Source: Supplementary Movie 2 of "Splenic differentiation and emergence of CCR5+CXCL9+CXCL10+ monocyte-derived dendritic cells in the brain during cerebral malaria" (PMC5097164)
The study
The authors infect mice with Plasmodium berghei ANKA, a model of cerebral malaria, and study where MO-DCs arise, where they go and whether the chemokine receptor CCR5 matters.

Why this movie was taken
It belongs to a set of live brain recordings comparing transferred wild-type and CCR5-/- cells. By its caption, this one shows wild-type cells in an infected wild-type C57BL/6 mouse; Movie 1 has the same caption, and several captions in the set repeat, so the exact condition is not fully certain. An MO-DC-enriched population (CD11b+ CD11c+) from spleens of infected mice, day 5, was labelled with CFSE (green) and injected intravenously, one million cells per mouse. Anti-CD31-PE (red) marks blood vessel endothelium. Confocal imaging, x20 objective, through a cranial window over the parietal cortex with the dura intact, in an anaesthetised mouse 15-30 min after transfer. Single panel; a printed clock starts near zero but is hard to read at the end. No scale bar.

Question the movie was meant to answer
Are labelled cells seen in this brain field after transfer, and if so, where are they and how do they behave over time?

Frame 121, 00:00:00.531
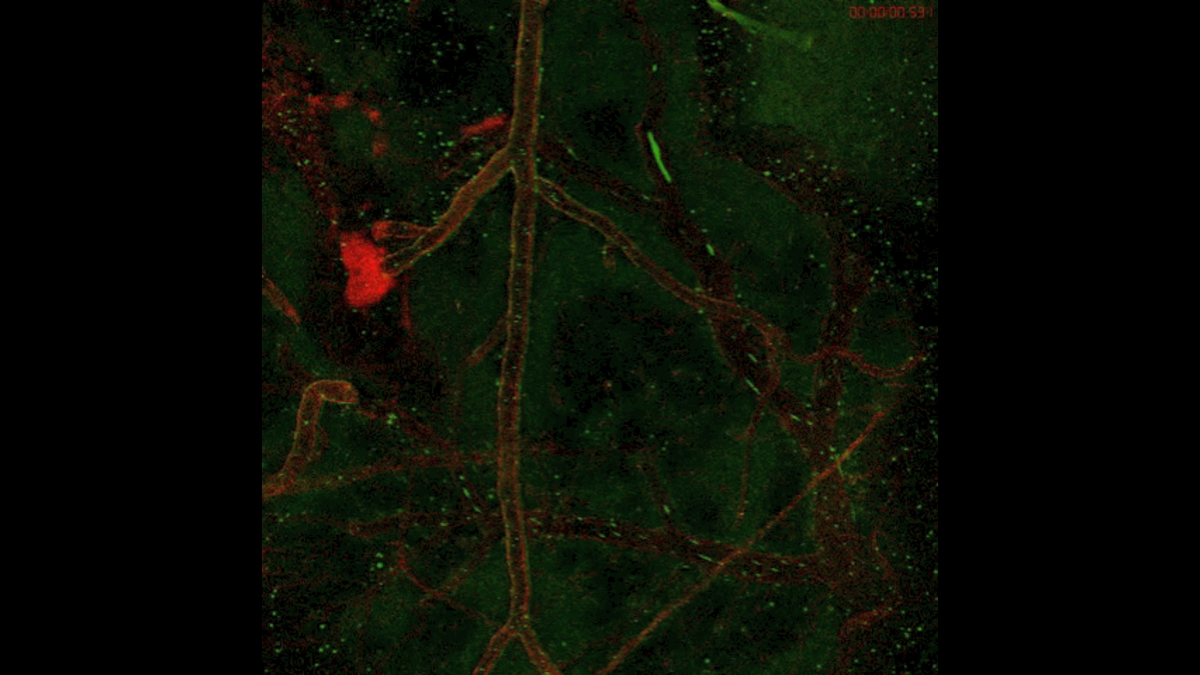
This is the surface circulation of a living mouse cortex in early cerebral malaria, seen through intact dura. The movie's opening title, "WT inf > WT inf", says that wild-type cells from infected donors went into an infected wild-type mouse. Arterioles feed the cortex and venules drain it. In other studies of this model, leukocytes adhere mainly in the venules [PMC3118350, PMC4102563]. The movie asks whether transferred MO-DC-enriched cells, injected minutes earlier, pass through these vessels, roll, arrest or leave them.

Anti-CD31-PE outlines the endothelium unevenly. The long, straight, sharply walled branching vessel is probably an arteriole, while the wider, faintly lined channels beside and below it are probably venules. The intensely labelled patch on the left may be pooled antibody or a dural structure; it does not by itself prove leakage.

CFSE signal is already inside the vessels. The brightest object lies along the axis of a probable venule, with shorter streaks downstream or upstream of it, along the lower venule and in that vessel's side branch. Free-flowing leukocytes look like streaks in other intravital work [PMC4102563], so a cell carried along during the scan explains this stretched shape better than a cell squeezed by the walls, though one frame cannot establish speed. The many tiny specks, in and outside vessels, are about as wide as many of the streaks, so size alone cannot say whether they are cells, fragments or autofluorescence. No adhesion or exit can be judged yet.

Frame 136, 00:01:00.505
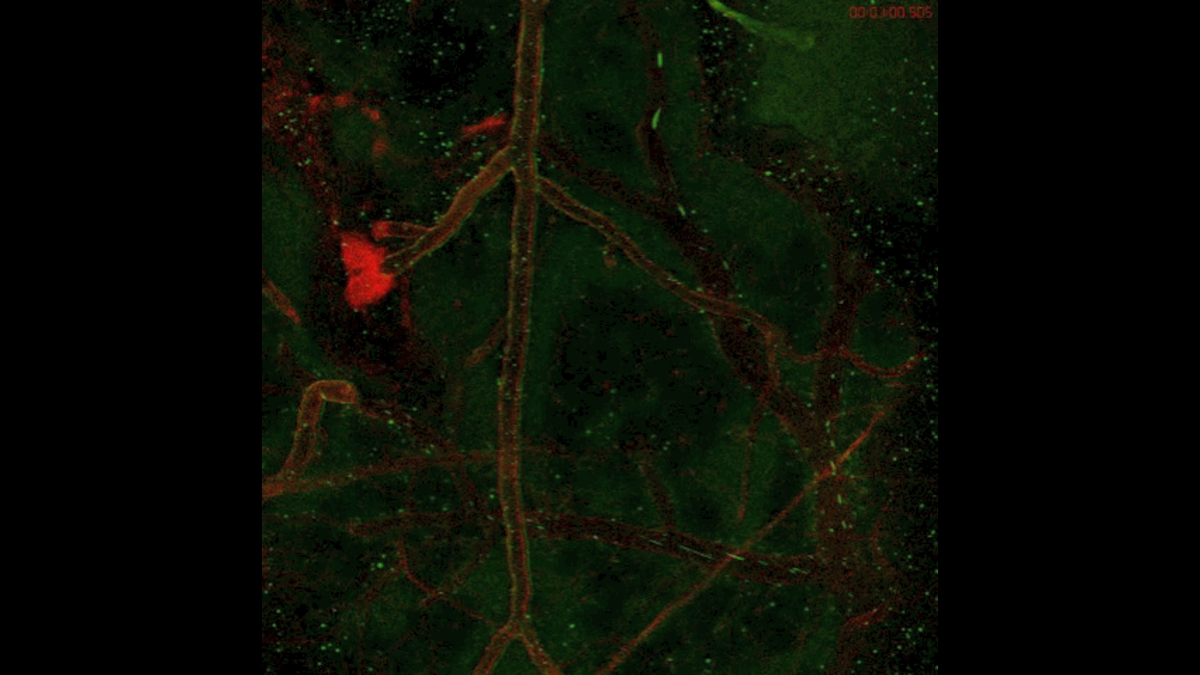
Blood keeps carrying labelled material through the surface vessels, and the brightest cell seen a minute ago has not stayed where it was. The stretch of probable venule that held it is now empty, although a thick, bright cell lies at the bend just beside that place and another farther up the same vessel. Other CFSE streaks appear in the lower venule and where the channels join. This turnover argues against firm arrest of that cell and supports the earlier reading of its stretched shape as motion during the scan. It may have flowed on freely or rolled before release: monocytes rolling in venules in this model averaged about 5-23 µm per second [PMC4102563], so even a roller would travel hundreds of micrometres in a minute. A one-minute gap therefore cannot separate these, show direction, or match cells between frames.

The joining of these channels into a wider trunk fits venous drainage. Unlike the streaks, about half of the small CFSE-channel specks, inside and outside the vessels, recur in the same places, far above the 4% expected by chance. So most of these are not flowing platelets or noise, but they could be debris, autofluorescent resident cells or lodged material rather than emigrated MO-DCs. The CD31 outline and the intense patch are essentially unchanged, so no vessel remodelling is evident.

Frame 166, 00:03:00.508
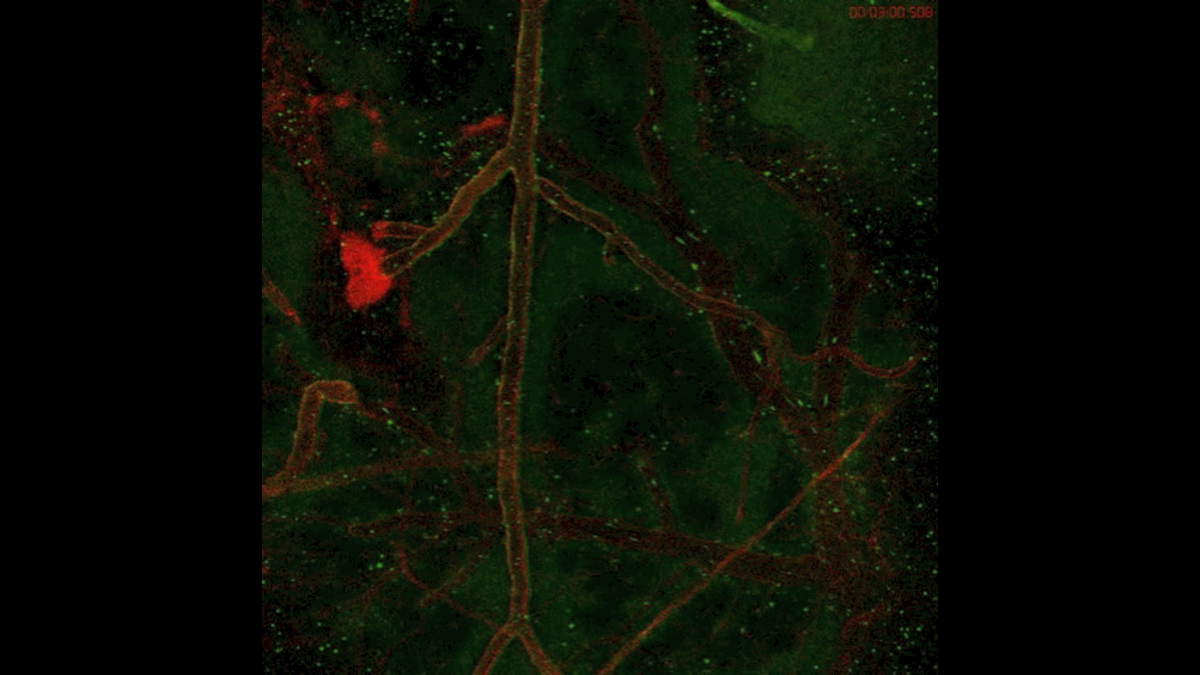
Transferred CFSE-labelled cells are still passing through the draining vessels, with no convincing arrest. The upper venule that carried two bright cells has emptied of them. Streaks appeared for a time in the right-hand tributary, and now several lie along the central probable venule and near its junction. At two minutes a bright cell sat at the mouth of a short side branch of the lower venule; a minute later it had gone, and a compact spot lay farther up that branch, while the lower venule had lost its bright streaks. Supply to each channel is therefore intermittent, as expected for a small labelled population diluted in blood.

The streaks lie along the vessel axis, which fits transport in flow. A few shorter, thicker ones in the central venule could be slower cells near the wall, perhaps rolling, but the view refreshes only about once a minute, so speed and brief contacts are lost. Few bright streaks in the probable arteriole do not show that cells avoid it, because faster flow would make them harder to catch.

The lower-left cluster stays put, and no cell is seen crossing the CD31-marked wall.

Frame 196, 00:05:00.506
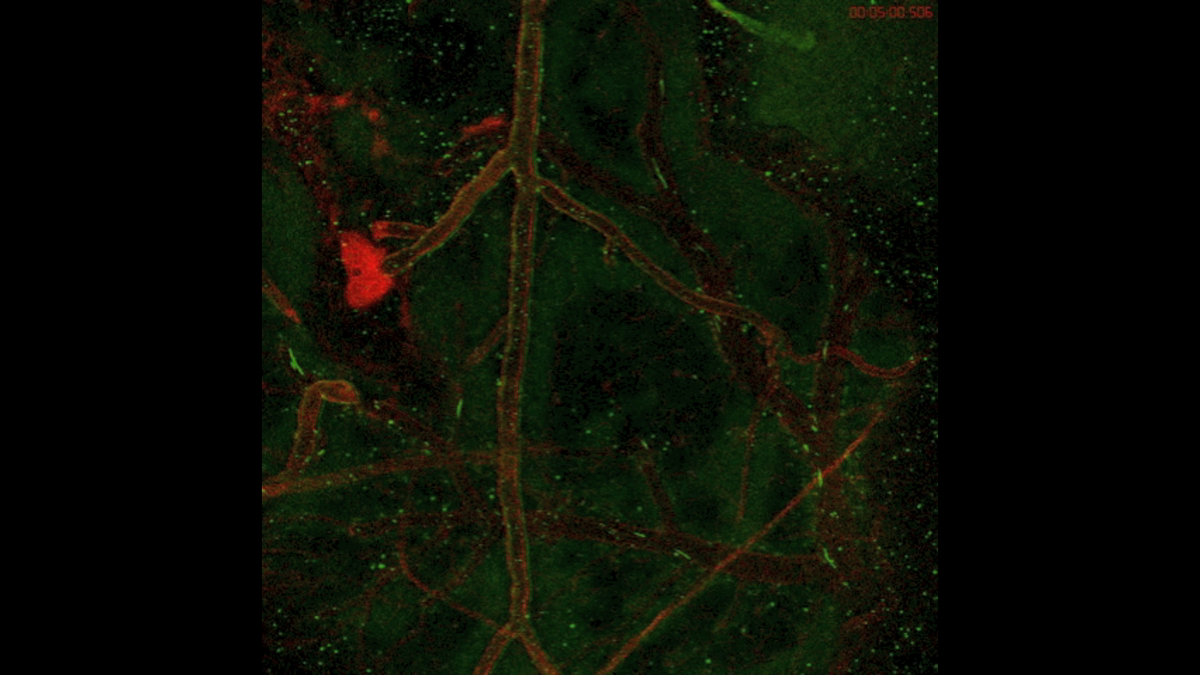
Labelled cells are still being carried through the venous network, now in more of its branches at once, and none has visibly settled. A short, thick CFSE-positive cell appeared at four minutes in the central probable venule, where the arteriolar branch crosses it, and was gone a minute later. It may have rolled or paused briefly, but it shows no lasting arrest. By five minutes, long streaks lie in the upper venule, and others lie in the lower venule and along the trunk where the channels join. This looks like a fresh, chance group of cells passing through rather than accumulation, although a slight change of focus could add to the apparent increase.

Two new streaks appear on the left. One lies along a thin, straight vessel with a weak but definite CD31 outline, and the other runs along the edge of a broader, fainter CD31-marked band. Their sudden appearance, stretched shape and alignment fit flow through weakly labelled vessels better than emigration into tissue, though this is not proven for the second. The lower-left cluster remains in place, and no wall crossing is seen.

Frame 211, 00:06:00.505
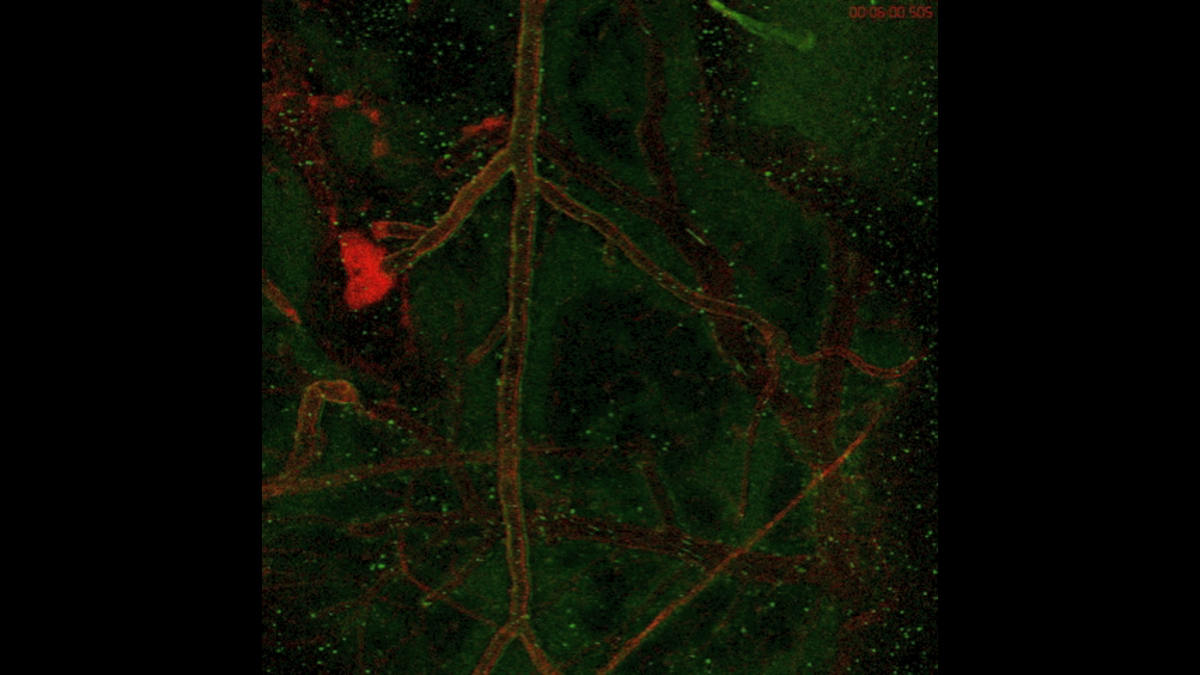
The wave of labelled cells seen at five minutes has largely cleared, so it was a passing group and not the start of accumulation. The bright CFSE streaks along the trunk where the channels join are gone, as are those in the upper venule. A single straight streak now lies in the central venule, just beyond the point where its two tributaries meet, and thin dashes in the lower venule are aligned with its axis, as expected for cells carried in flow.

Both streaks on the left have also vanished. This strengthens the case for transit through weakly CD31-labelled vessels and weakens the case for emigration, since a cell in tissue would rarely move out of view within a minute, although a small focus shift could hide one.

A compact CFSE spot has appeared beside thin, crossing vessels at lower left. It could be a cell slowed or lodged there, or just passing; only persistence would show arrest. The nearby cluster remains fixed.

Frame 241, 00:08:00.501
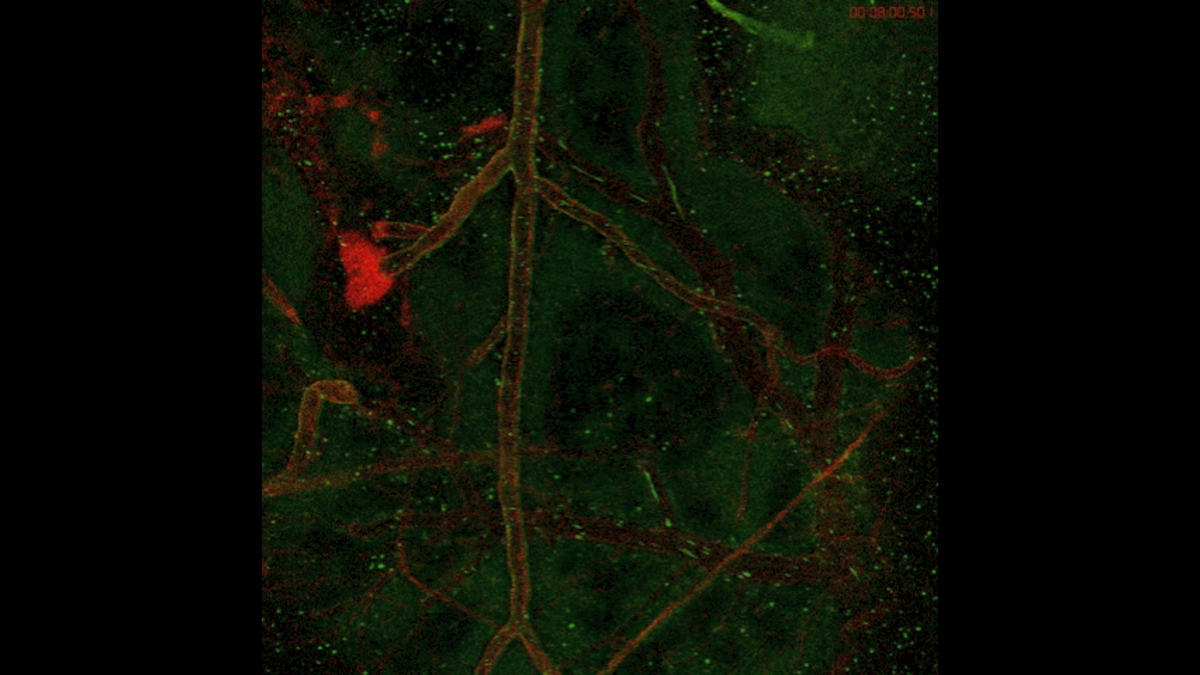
Another group of CFSE-labelled cells is passing through the venous network after a quiet spell, and still none has settled there. At seven minutes the upper venule carried little bright signal, while a loose row of short streaks lay along the lower venule. By eight minutes streaks fill both upper tributaries, including a long one just before they join, and the lower venule shows a changed set. The side branch of the lower venule, empty a minute earlier, now holds an elongated streak, with a compact spot where it joins; labelled cells are probably draining from it into the larger vessel.

The compact spot beside the thin lower-left vessels was still present, slightly shifted, at seven minutes and is gone at eight. A cell that flowed freely would not linger there, so this was probably a cell held or slowed for about a minute, though a successor could look the same.

Outside the wide venules, two other compact spots are creeping while their neighbours hold still. One, below and beyond the lower-left cluster, has moved about five times its own width since 3:00. The other has moved about three widths since 2:00 along the CD31-outlined vessel that runs crosswise at left. Such slow, directed movement fits crawling cells, probably on or beside endothelium. They are not proven to be transferred cells. The cluster itself persists.

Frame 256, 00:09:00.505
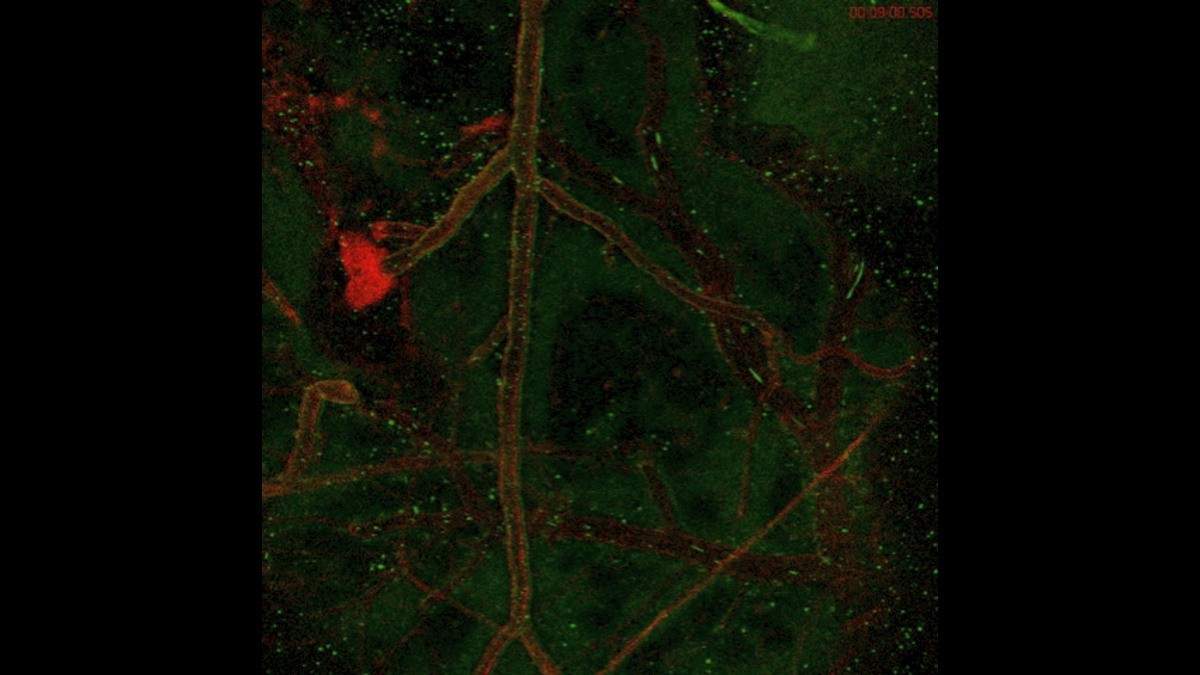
Labelled cells keep turning over in the venous network, and the venous segments that held bright cells a minute ago have released them. The lower venule's side branch is empty and the spot at its mouth is gone, so that cell passed through, perhaps after brief rolling, without lasting arrest.

In the upper tributaries, shorter, thicker CFSE streaks have replaced the long ones. Blood moves more slowly near a vessel wall than along its axis, so these may be slower, near-wall cells, but pulsing flow or scan timing could also shorten a streak. The right-hand venule now carries a long streak with a shorter one beside it, and another cell lies in the central venule before the trunk, while the lower venule carries fewer.

The wide dark band beyond the right-hand venule behaves differently. One larger compact spot at its margin and some twenty smaller ones across it keep their places, and no streak passes through. This band is therefore probably not an open, flowing venule at this depth; overlying dura or shadowed tissue with autofluorescent or trapped specks fits better, so the spots are weak evidence of adhesion. The lower-left cluster remains, and no wall crossing is visible.

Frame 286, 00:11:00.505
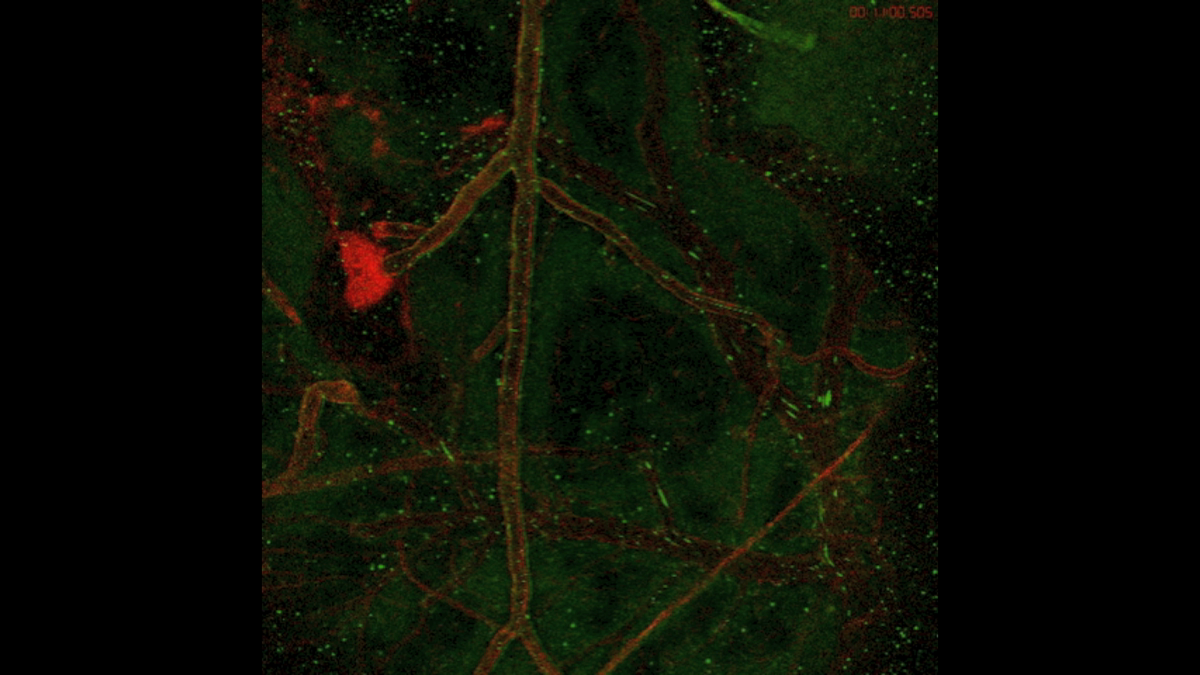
A denser group of CFSE-labelled cells is now entering the venous network, after a lull at ten minutes when the upper venule was clear and the central venule held only a few thin streaks. By eleven minutes, parallel streaks lie where the central venule meets the trunk, others run along the trunk itself, and a long pair occupies an upper tributary. Such bursts fit uneven delivery of cells in blood, though a small focus shift may add to the rise.

The side branch of the lower venule, empty at nine and ten minutes, holds an elongated streak again. This supports the earlier view that it feeds labelled cells into the larger vessel. At left, a vessel running toward the lower venule carried a bright streak at ten minutes and a longer one almost on the same spot at eleven: a slow cell or two in succession. Fine dashes along the arteriolar branch probably mark faster passage.

A broad, irregular CFSE-positive object in the right-hand venule, just before the trunk, stands out from the slender streaks. It may be several cells travelling together, or a slowed cell near the wall; it was absent a minute ago, so arrest cannot be judged. The spot creeping along the crosswise vessel at left has advanced further, while the lower-left cluster remains fixed.

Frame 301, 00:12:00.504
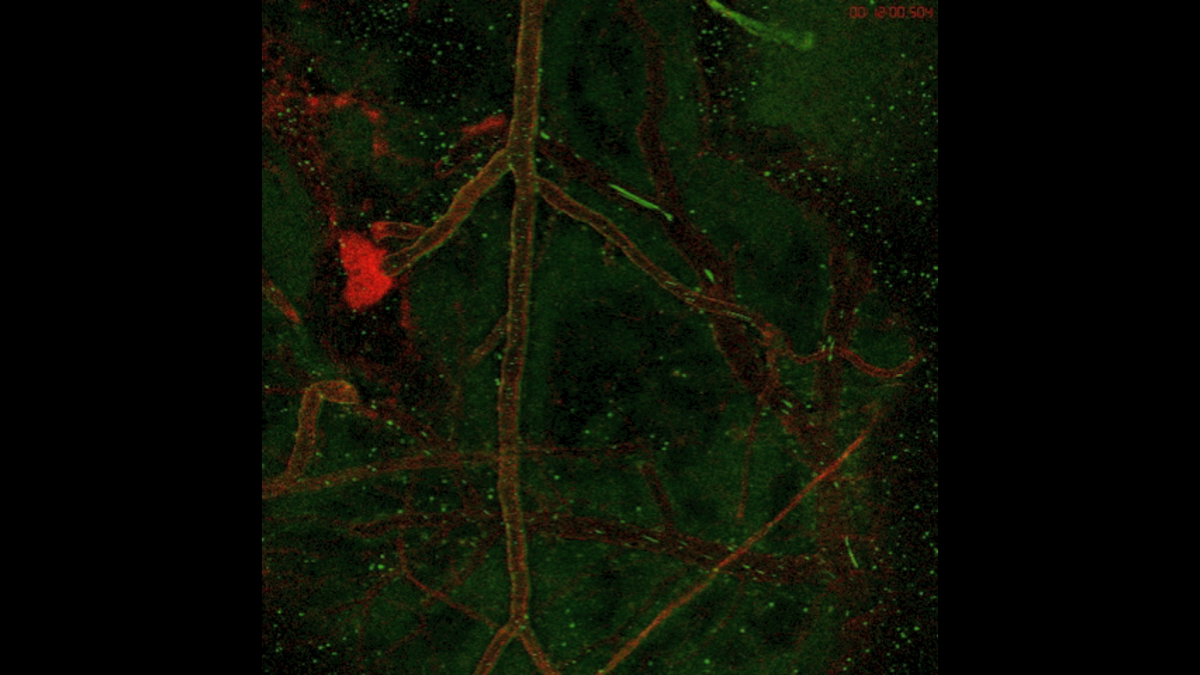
The cells of the eleven-minute burst have largely been exchanged, but the burst itself continues: the venous network holds about as much bright CFSE signal as a minute ago, in other places. The broad object in the right-hand venule is gone from the spot where it lay before the trunk, so it was not lastingly arrested. A few short streaks now lie farther up that vessel, where the thin branch crosses it, and are more likely new arrivals. The trunk has lost most of its streaks but carries one long one near its lower end, and the lower venule's side branch is empty again, consistent with intermittent drainage.

A long, bright double streak in the upper tributary probably marks cells moving together in flow. In contrast, a short, thick cell lies in the central venule just above the arteriolar crossing. Where the central venule meets the trunk, two bright, parallel streaks sit within about one cell width of the pair seen a minute ago, though shorter. Slow rolling or a brief stop could explain this, but so could successive cells following the same stream. The lower-left cluster remains, with no visible wall crossing.

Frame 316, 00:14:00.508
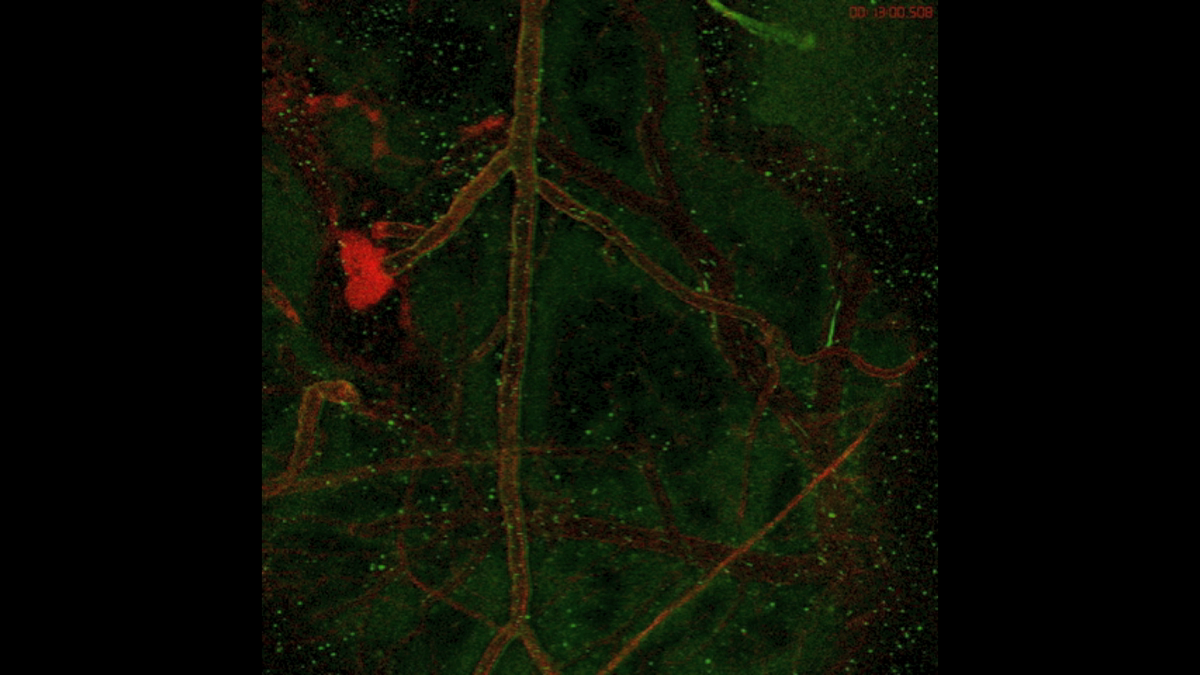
One minute on by the printed clock (13:00), flow has again replaced the brightest CFSE-labelled cells, and the venules show no clear lasting arrest. The double streak in the upper-left tributary has gone, and so has the bright pair where the central venule meets the trunk. The short, thick cell in the central venule is also missing, but four thinner, short streaks now lie around its place. It may have left and been followed by others, or moved on slowly, so brief slow rolling is not excluded. Fainter streaks continue along the same side of this venule beyond the arteriolar crossing.

Rolling near the wall could produce such a file. Laminar flow could too: where venules merge, their streams tend to run side by side with little mixing, so cells from one tributary would keep to one side. Repeated use of this path therefore does not prove adhesion.

The right-hand venule has exchanged its short streaks for one long streak along its edge, probably a faster passage. The trunk and lower venule carry little bright signal, although a slight focus shift may contribute. The lower-left cluster persists, and no wall crossing is visible.

